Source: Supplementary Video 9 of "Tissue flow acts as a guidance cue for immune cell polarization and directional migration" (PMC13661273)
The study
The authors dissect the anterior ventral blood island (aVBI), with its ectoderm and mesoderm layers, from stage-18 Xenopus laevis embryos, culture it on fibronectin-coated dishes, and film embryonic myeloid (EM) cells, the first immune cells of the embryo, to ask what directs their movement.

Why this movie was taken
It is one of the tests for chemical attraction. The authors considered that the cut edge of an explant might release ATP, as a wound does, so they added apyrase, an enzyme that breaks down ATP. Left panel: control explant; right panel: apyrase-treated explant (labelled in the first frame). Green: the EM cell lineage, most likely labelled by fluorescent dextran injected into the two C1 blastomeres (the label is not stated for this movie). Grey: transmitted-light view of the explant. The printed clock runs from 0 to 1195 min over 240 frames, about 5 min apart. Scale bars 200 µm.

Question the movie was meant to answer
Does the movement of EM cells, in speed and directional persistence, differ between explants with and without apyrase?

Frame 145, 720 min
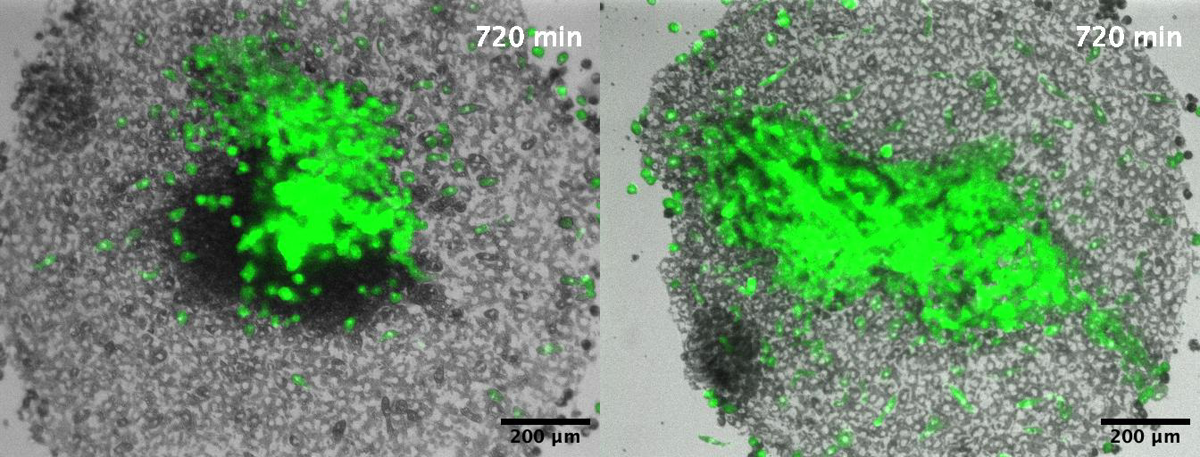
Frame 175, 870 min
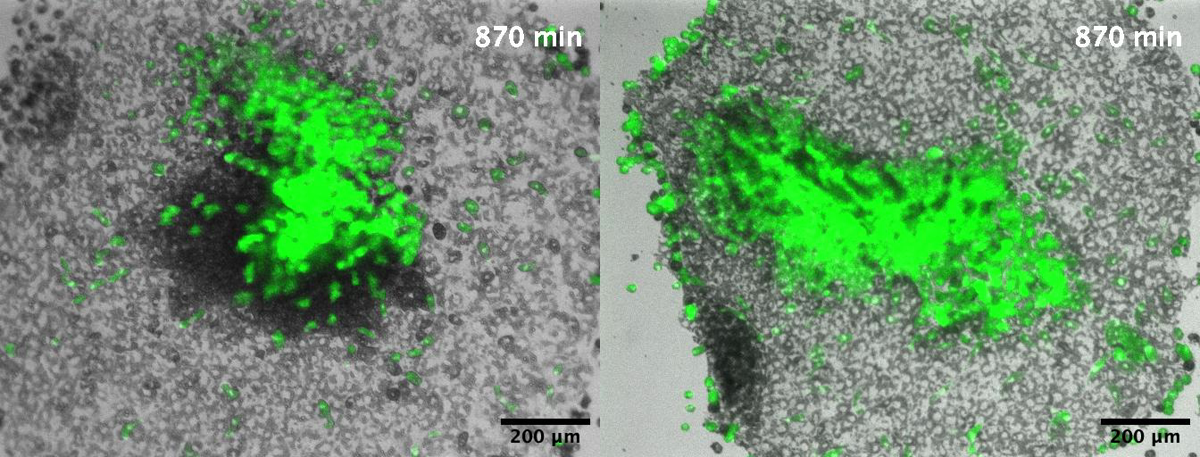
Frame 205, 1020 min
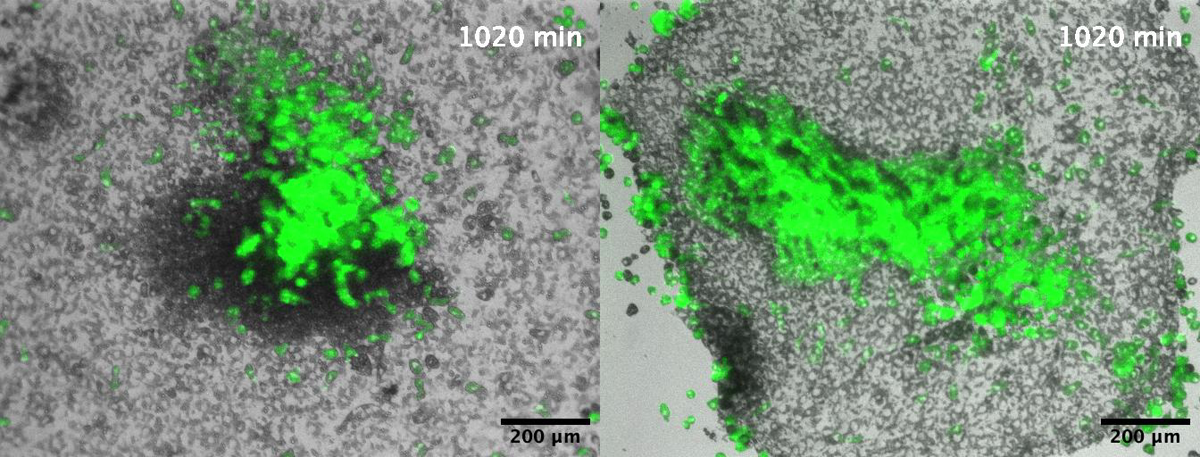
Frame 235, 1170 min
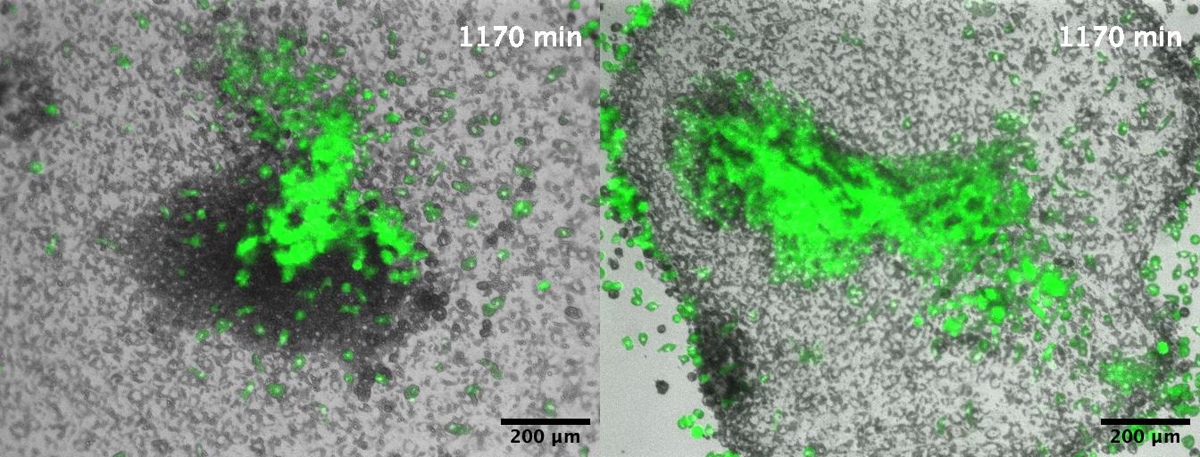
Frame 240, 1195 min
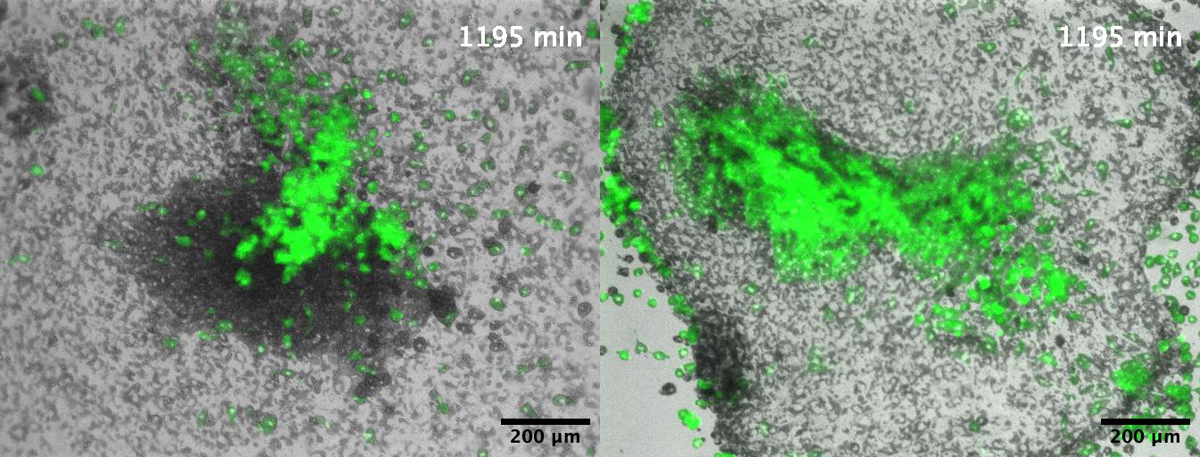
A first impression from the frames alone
EM cells line the margin without ATP being clearly needed; a trap at the edge could suffice. Seen: labelled cells build into a discontinuous row and clumps at the treated margin, and also collect on the visible part of the control margin, while other cells remain scattered through the tissue. Inference: random dispersal followed by retention where the substrate changes could give this pattern without a long-range attractant. Shed cells, tissue retraction and a cue other than ATP remain possible. Established: apyrase removes ATP but leaves AMP, which ectoenzymes can convert to adenosine, so purine signalling as a whole is not excluded.

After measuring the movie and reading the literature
Frog embryonic immune cells collect at tissue's rim
In cultured frog tissue, young immune cells come to lie in a leaky row of rounded cells and clumps along the tissue's free edge, also in the one explant given the ATP-destroying enzyme apyrase, but what makes them stay there is not known.

Embryonic myeloid cells leave a central mass and move out through a spreading ectoderm. The first reader saw them lining the margin under apyrase and proposed random dispersal plus a trap at the edge. The cause could not be tested here: there is no uncut edge, ATP sensor or adhesion test, and one explant per condition.

The row is real. On the treated left flank the outermost 25 µm went from 0 labelled cells to 23 per frame (7.2 per 10^4 µm2) by frames 170-190, while tissue 50-150 µm inside held 0.7-0.9. Close views show rounded, clumping cells on the outer side of the contour. The edge mostly advanced there, so retraction is not the main cause. The control shows about 2 cells per frame on one margin before it leaves the field, and none on the other.

On this flank, cells 100-200 µm inside moved outward 0.17-0.54 µm/min faster than the tissue; at the rim the excess was near zero. Rim cells were slower than interior cells, and 454 of 479 steps stayed in the rim band. Several measurements go against a simple account. The excess was already near zero 50-75 µm inside in earlier frames, and was inward at two depths on the right flank. Tracked steps into the rim (18) barely exceed steps back (17), so the tracks do not explain the filling. Movement across the rim is no more confined than along it, and 36 of 42 outside steps stay outside. The data show slowing and riding with the edge, not a trap.

Rows occur in 7 of 10 explants in five other movies, three of these by eye only. Video 11 has a row before and during draining (4.7-5.7 per 10^4 µm2), although at its last time point the 25-50 µm band is as dense (5.7). In Video 3 many cells scatter beyond the edge, and its early frame has no excess; the Video 17 control has none at frame 170. Heparanase, PTX and fragment explants show no clear row.

The source paper already judges ATP and soluble attractants unlikely and names tissue flow as the cue. It reports rounding and loss of polarity outside, and its review file mentions escape at the edge. Its tracks stop at the edge. I found no description of rim build-up, but no figure image was available, including Extended Data Fig. 2.

The likeliest reading is that outward-biased cells lose that bias near the edge and collect there. It follows closely from the paper's own model. Adhesion, a bound cue and adenosine stay open. Long single-cell tracks through exit, and confined edges, would decide.

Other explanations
1. Adhesive or physical trap at the edge (about 35%, may act together with the above). For: clumps; 95% of rim steps stay, against 62 of 91 (68%) in the narrower next inner band; 6 of 42 outside steps return to the rim. Against: 36 of 42 outside steps stay outside; 8 of 479 rim steps leave outward; displacement across the rim is not more restricted than along it (760 against 472 µm2 at 120 min).
2. Attractant from the edge (about 10%). For: outward bias inside. Against: bias does not grow towards the edge; row present before and during draining in one explant; the paper's tests. A bound cue is open.
3. ATP (about 5%). Against: row forms in 1 of 1 apyrase explant. Enzyme activity not shown; adenosine not excluded.
4. Random dispersal plus retention. Weakened by the outward bias on the left flank, not excluded given the right-flank values.
5. Shed or dead cells (about 10% for green cells). Against: shape changes and wandering cells by eye. For: dark rounded cells at the margin from the start; no viability test.
6. Retraction leaves cells behind on the right margin, frames 220-240; not the main cause on the left.

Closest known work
PMC13661273 (source paper, the only paper opened). Same: ATP and soluble attractants judged unlikely; outward movement guided by ectodermal flow; cells round up and lose polarity outside. Left as new: the time course and density of the rim row, and slow movement with the edge. Not opened, seen only as search listings, so no claim rests on them: PMC4685038 (Xenopus inflammation after injury), PMC13607135 (Xenopus primitive myeloid cells), PMC9271085 (macrophage invasion).

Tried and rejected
First two masks missed dark tissue or took text for tissue; rebuilt. Right-margin rates of change of distance to edge are mask jumps, not used. A restoring force at the rim was looked for and not found. Control-against-apyrase density rejected: label amount, distance to edge and field of view differ. Automatic masks failed on Videos 10 and 12.

